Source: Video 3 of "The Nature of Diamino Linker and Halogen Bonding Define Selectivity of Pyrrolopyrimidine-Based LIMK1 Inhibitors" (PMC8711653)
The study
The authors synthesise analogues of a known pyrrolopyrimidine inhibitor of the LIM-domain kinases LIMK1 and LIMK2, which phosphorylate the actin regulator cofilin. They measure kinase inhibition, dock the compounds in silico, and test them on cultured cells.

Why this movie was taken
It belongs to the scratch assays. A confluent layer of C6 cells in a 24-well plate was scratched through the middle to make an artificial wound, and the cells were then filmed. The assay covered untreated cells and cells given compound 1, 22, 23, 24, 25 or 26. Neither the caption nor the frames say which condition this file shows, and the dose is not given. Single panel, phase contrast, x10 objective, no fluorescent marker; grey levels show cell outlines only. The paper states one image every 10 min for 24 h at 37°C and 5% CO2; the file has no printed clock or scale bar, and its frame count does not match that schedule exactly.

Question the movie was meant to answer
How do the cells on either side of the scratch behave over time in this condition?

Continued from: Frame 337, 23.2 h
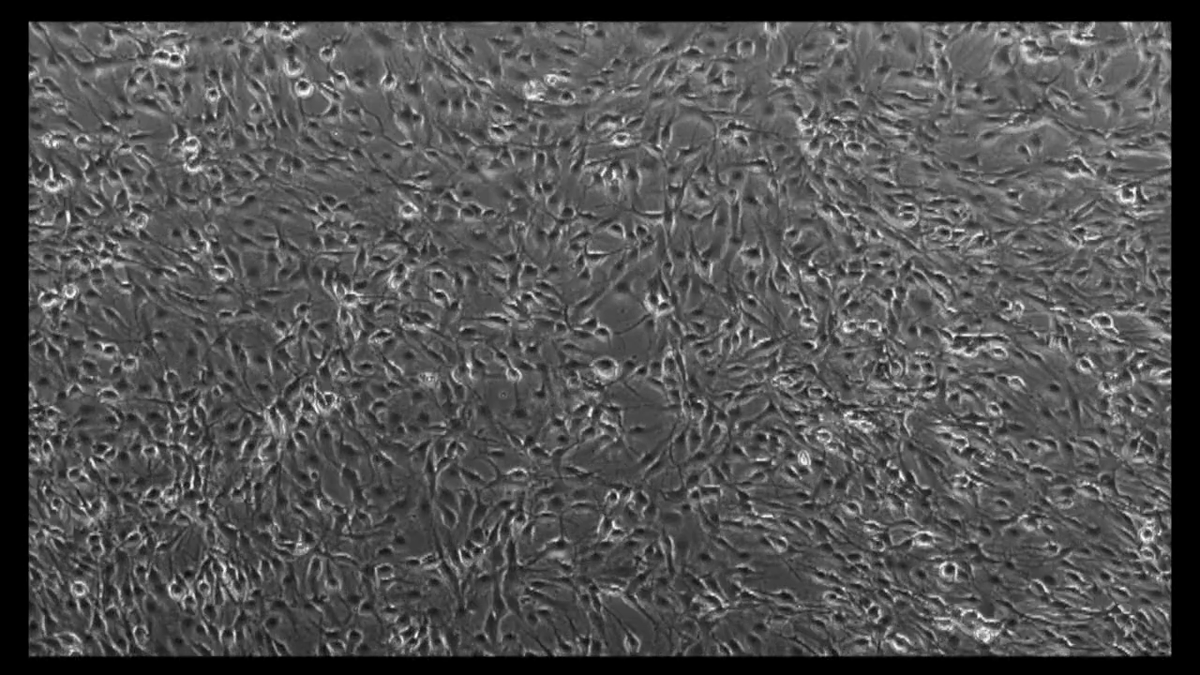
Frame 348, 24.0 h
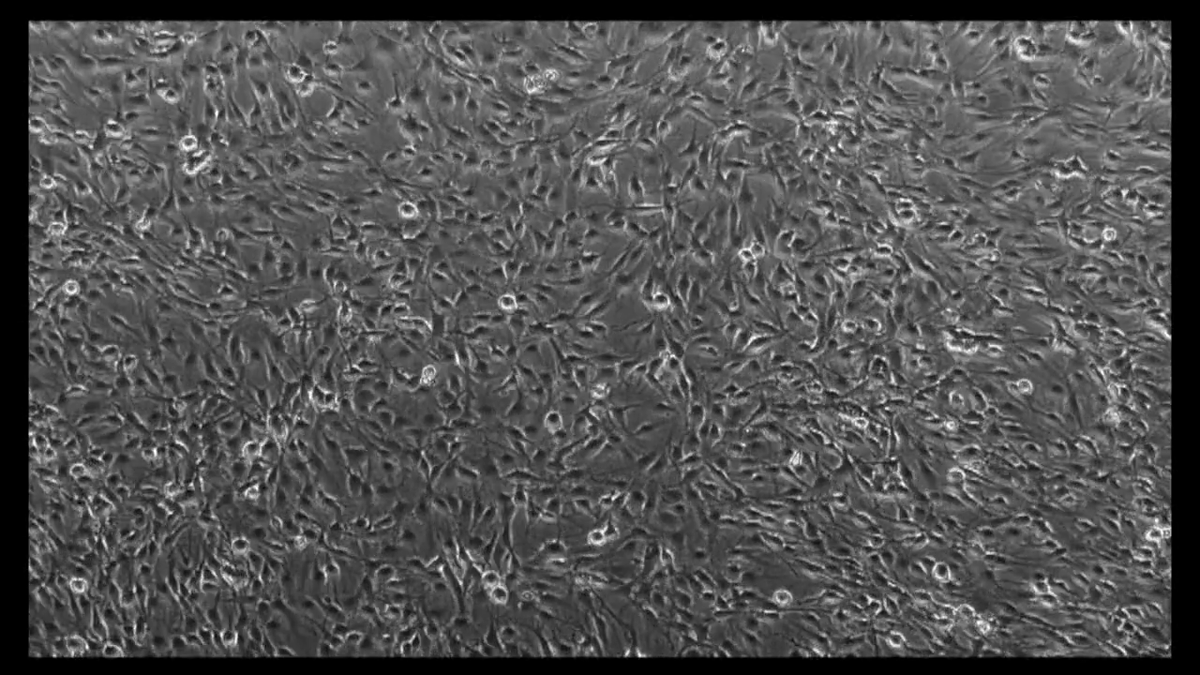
The cells finish the recording still dividing and rearranging within the closed wound. In the bridge, the new sphere loses its roundness by 23.7 h, and spread cells radiate across much of the bare patch by 24.0 h, so that opening was largely temporary. Protrusion and respreading probably refilled it.

In the left sheet, a cell round at 23.2–23.4 h is two-lobed at 23.5 h and flat by 23.7 h, probably a completed division. In the upper wound, another is round at 23.7 h and two-lobed by 24.0 h, while several more remain round with unknown outcomes. The oval body in the right sheet and the granular material high in the former wound persist without respreading, so death remains likely for both.

Overall, these cells could migrate, divide and close most of the scratch by about 18 h. Division probably contributed, so closure cannot measure migration alone, and without a matched control it cannot reveal any effect of LIMK inhibition.

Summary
C6 glioma cells closed this scratch by crawling as loosely connected individuals while dividing throughout. At 0 h few cells protruded into the gap; by 1.2 h edge cells were extending tapered processes and both margins were already moving. Closure then ran at a nearly constant pace: about 6% of the original gap was covered each hour until about 14 h, leaving roughly 80% open at 3 h, 60% at 6.2 h and a quarter at 12 h. This probably reflects continuous coupling of actin assembly, cofilin-dependent filament turnover, adhesion and rear retraction, none of which was imaged directly. Spindle-shaped and multi-armed leaders went first, and cells behind aligned and filled in. The fronts nearly met by 12.0 h, bridged at about 13.3 h and left separate pockets, which filled more slowly, as the free edge shrank, until about 1% was open at 18 h. Meanwhile, cells repeatedly rounded up, became two-lobed and respread, including at the edges, so mitosis only briefly interrupted migration. From 18 to 24 h, cells divided and rearranged in place. The scar became denser, although small patches reopened and refilled. A few cells probably died.

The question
The movie answers clearly how the cells behaved, but only partly what the condition means. Cells on both sides survived, polarised, advanced unevenly as individuals and covered nearly all of the wound by about 18 h. The frames at 0.0, 6.2, 12.2 and 18.3 h show this progression; the 24.0 h frame shows a nearly uniform layer that still contains many rounded cells. Division occurred in both sheets and within the wound, so closure combines migration with probable proliferation. Five of the study's other movies, also unlabelled, give some context: three close by about 16–18 h like this one, while two still have about 40% and 65% of their original gap open at 24 h, with sheets of rounder cells. This movie therefore belongs with the fast closers. Because the treatments are not identified and the sheets differ from the start, it cannot reveal whether LIMK inhibition slowed, hastened or left migration unchanged here.

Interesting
Leaders divided without the front collapsing. A cell lying free in the upper gap rounded at 2.8 h, and by 4.9 h its two daughters pointed parallel processes into the gap; the left tongue's leader rounded by 10.8 h, split by 11.2 h and flattened by 11.6 h. Daughters may inherit or rapidly rebuild the leader's role, perhaps guided by fibres the mother leaves attached. I am sure of the first division and fairly sure of the second, less of inheritance. Nuclear and actin reporters with lineage tracking, with and without a mitotic blocker, would test this.

The isolated mid-gap cell became bipolar yet travelled little, both before right-edge cells reached it at about 8 h and in the hours after. Opposing arms may stall it, while contact with a sheet biases edge cells outward. This is one cell, so confidence is low. Tracking sparse and edge cells, imaging Rac activity and perturbing N-cadherin could separate these ideas.

Rounding and division continued after closure, and a bare patch reopened around 22–23 h. Contact may restrain proliferation weakly, and mitotic retraction may open holes. The patch is clear; its cause is uncertain. EdU or FUCCI measurements against local density, plus membrane imaging, would test both.

